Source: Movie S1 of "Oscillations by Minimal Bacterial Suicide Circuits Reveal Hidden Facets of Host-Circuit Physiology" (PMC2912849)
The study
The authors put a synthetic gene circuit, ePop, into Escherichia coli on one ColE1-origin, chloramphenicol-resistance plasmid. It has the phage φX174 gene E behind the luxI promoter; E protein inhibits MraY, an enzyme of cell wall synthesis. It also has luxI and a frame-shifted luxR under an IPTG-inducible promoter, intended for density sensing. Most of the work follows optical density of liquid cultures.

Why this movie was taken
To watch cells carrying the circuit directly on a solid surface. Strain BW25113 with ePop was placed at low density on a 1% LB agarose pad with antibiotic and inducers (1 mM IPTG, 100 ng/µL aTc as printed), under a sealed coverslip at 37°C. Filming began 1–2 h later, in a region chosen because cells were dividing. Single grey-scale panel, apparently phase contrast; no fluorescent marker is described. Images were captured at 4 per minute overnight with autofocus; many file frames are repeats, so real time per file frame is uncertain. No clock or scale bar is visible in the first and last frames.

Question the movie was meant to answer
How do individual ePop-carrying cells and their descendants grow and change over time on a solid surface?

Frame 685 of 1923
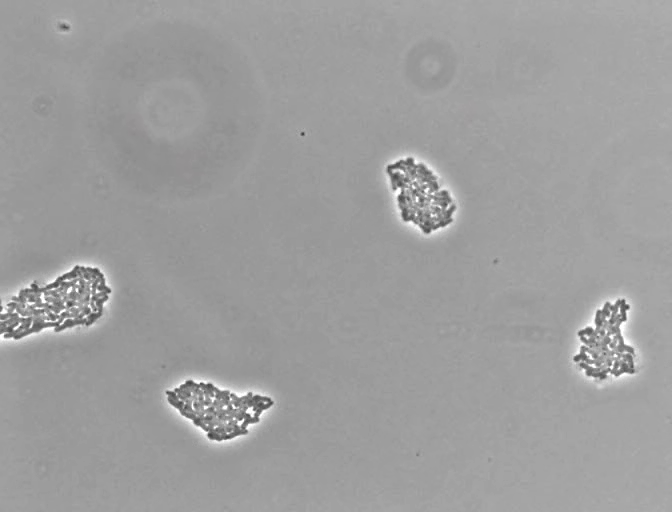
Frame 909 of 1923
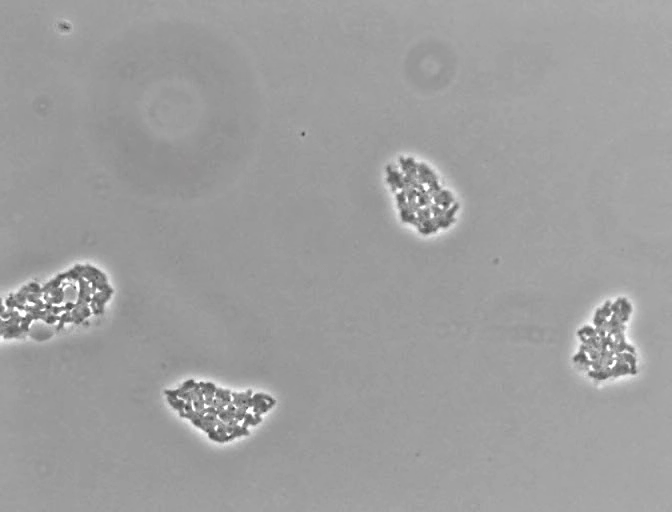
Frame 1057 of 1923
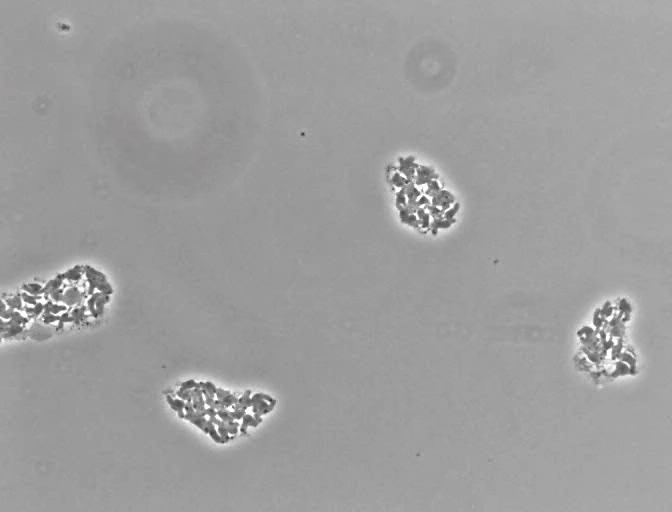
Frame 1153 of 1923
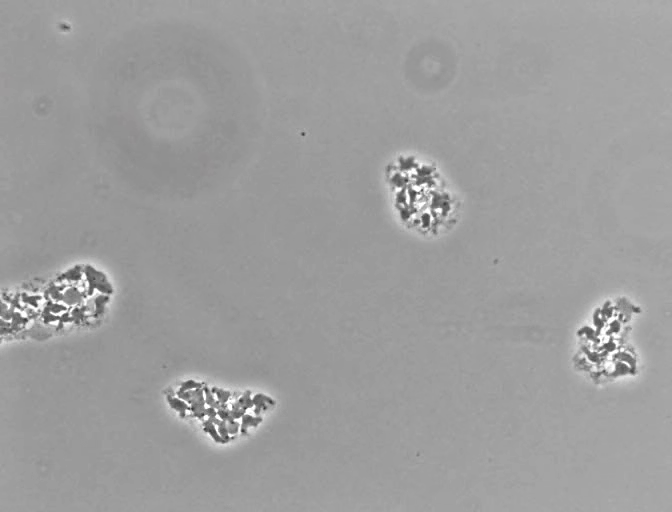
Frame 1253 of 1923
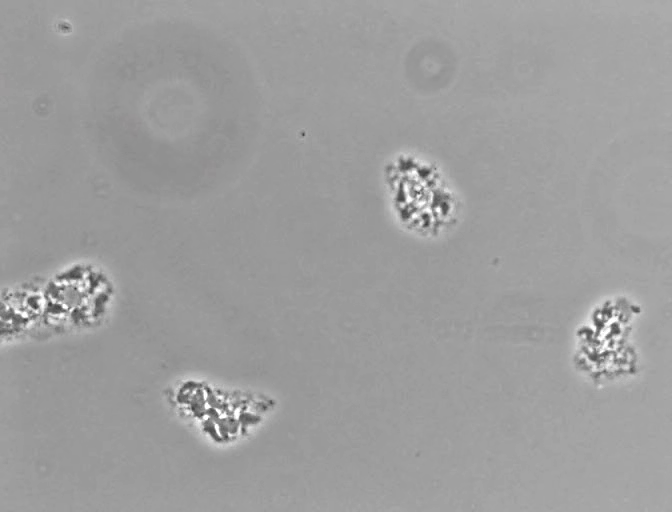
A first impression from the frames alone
Many rods are replaced by fewer, larger, dense bodies, which may be fused or wall-deficient cells. Seen: packed rods lose their boundaries by about 659-769. By about 1043-1153 the colonies are mosaics of smooth, irregular dense bodies, many much wider than a rod. Some persist as broad bodies to the end while colony outlines barely change. Established: E. coli with blocked wall synthesis can become wall-deficient spheroplasts or L-form-like cells when protected osmotically. Inference: bodies larger than one rod need either membrane growth after division stops, flattening, or fusion of neighbours. Fusion would mix plasmids and E protein between cells, an outcome not anticipated by the circuit design.

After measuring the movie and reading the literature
Dying rods swell into large dense bodies
In all four small colonies carrying the lysis circuit, rod-shaped E. coli bulge and become broad, tightly fitted bodies that mostly burst in patches, and a few survivors keep enlarging; whether any neighbours fuse cannot be decided from this movie.

What cannot be settled comes first: there is no membrane or wall stain, no two-colour mixing and no control movie, so neither wall loss, nor its cause, nor fusion is directly tested.

The change of form is real in 4 of 4 colonies. Packed rods at frame 525 bulge and kink from about 565 to 609, and most borders vanish by about 640-690, before most cells have burst. By 1057 the colonies are mosaics of smooth grey bodies. The largest late bodies are 12-15 pixels wide, about twice the width of isolated rods at the start. Drift is below one pixel, and bodies persist through focus changes.

Are these bodies fused cells? Two cases speak against taking missing borders as proof. A half-moon body that looked continuous at 1105 lost one part by 1129 and the rest by 1173. A touching late pair formed one object at about 1649-1721 and was separate again from 1745. These are one case each.

I also measured how much disappears when a body bursts. Of 87 detected losses from frame 765, 75 are at or below 110 pixels, the upper estimate for one uncrowded rod; 12 are larger, two above 173. This favours single-cell lysis, but weakly. The detector recovered one large body fully, yet only 91 pixels of another measuring 221. The lower colony also gave just 18 losses and two survivors for about 35 rods. Missed cells or some fusion could explain the gap.

Size does not decide it. The largest bodies have about 1 to 1.5 times the integrated darkness of long start rods, but rods at 525 were shorter, so growth or fusion is needed for some. Growth is available: 4 of 8 survivors enlarged at roughly constant darkness, one by 41%; the other four did not.

The best reading, about 65%, is closely pressed spheroplast-like cells that lyse mostly singly, with some survivors enlarging. Limited fusion keeps about 25%; widespread fusion is unlikely.

The paper reports only synchronous growth arrest and lysis for this movie; the figures opened, 1 and S1, show liquid cultures. The nearest paper opened, PMC8372035, shows bulging, swelling and lysis of beta-lactam-treated E. coli on LB agarose; amoeboid forms are known with penicillin and fosfomycin. What remains new is a gene E example in crowded microcolonies. Two-colour mixed colonies with a membrane dye would test fusion.

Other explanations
(1) Some fusion of two or a few neighbours, about 25%. For: fewer losses than rods; 12 of 87 loss units above 110 px, and sizes underestimated; late bodies two or more times the area expected for the shorter rods of 525. Against: one continuous-looking body proved to have at least two compartments; one touching pair separated; no fusion event identified. Not excluded. (2) Widespread multi-rod fusion, about 3%. For: smooth mosaics. Against: no loss above 173 px before 1250 as measured, and the 314 px loss was a survivor that had widened from 230 to 299 px after its neighbour was lost at about 1837; the underestimate weakens this. (3) Flattening of single rods without growth as the whole explanation, about 5%. For: many bodies are paler than rods; 4 of 8 survivors do not enlarge. Against: one gains 41% in area at constant darkness. Probably contributes. (4) Focus artefact, about 2%: bodies persist across sharp and blurred frames. Pale, enlarged bodies after sudden contrast loss (837; 1821-1825) are a separate state.

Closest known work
Nearest: PMC8372035 (opened, passages): beta-lactam-treated E. coli, BW25113 included, on LB agarose pads bulge, swell and lyse. Same: strain, support, sequence. Differs: cephalexin rather than gene E; bulges on individual cells. PMC7991099 (opened, passages): confined E. coli with penicillin G become amoeboid L-forms under hypertonic anaerobic conditions; others lyse. Differs: drug, osmoprotection, proliferation. PMC11589767 (opened, passages): fosfomycin blocks lipid II synthesis and gives heterogeneous amoeboid L-forms. PMC7582836 (opened, passages): review of spheroplast enlargement under wall inhibitors; outer-membrane fusion in Deinococcus needs high calcium. PMC9430406 (opened, passages): actinomycete L-form fusion about 1 in 100,000 under PEG or centrifugation, an underestimate; a different organism. PMC6463199 (abstract only): giant E. coli protoplasts. PMC9311611 (abstract only): ghosts said to keep original morphology. Left as new: the same kind of response with a gene E circuit in crowded microcolonies, with persisting broad bodies.

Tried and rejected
Threshold segmentation at 473 and 1057 merged touching rods; not used for counts. A first loss detector split a known large loss in two; the second recovers that loss but still underestimates others. A map of last dark time was fragmented and used only as a visual check. A 310 px survivor reading at 1665 was two touching bodies. Total body counts were not used because borders are unresolved. Real time per file frame was not assumed.

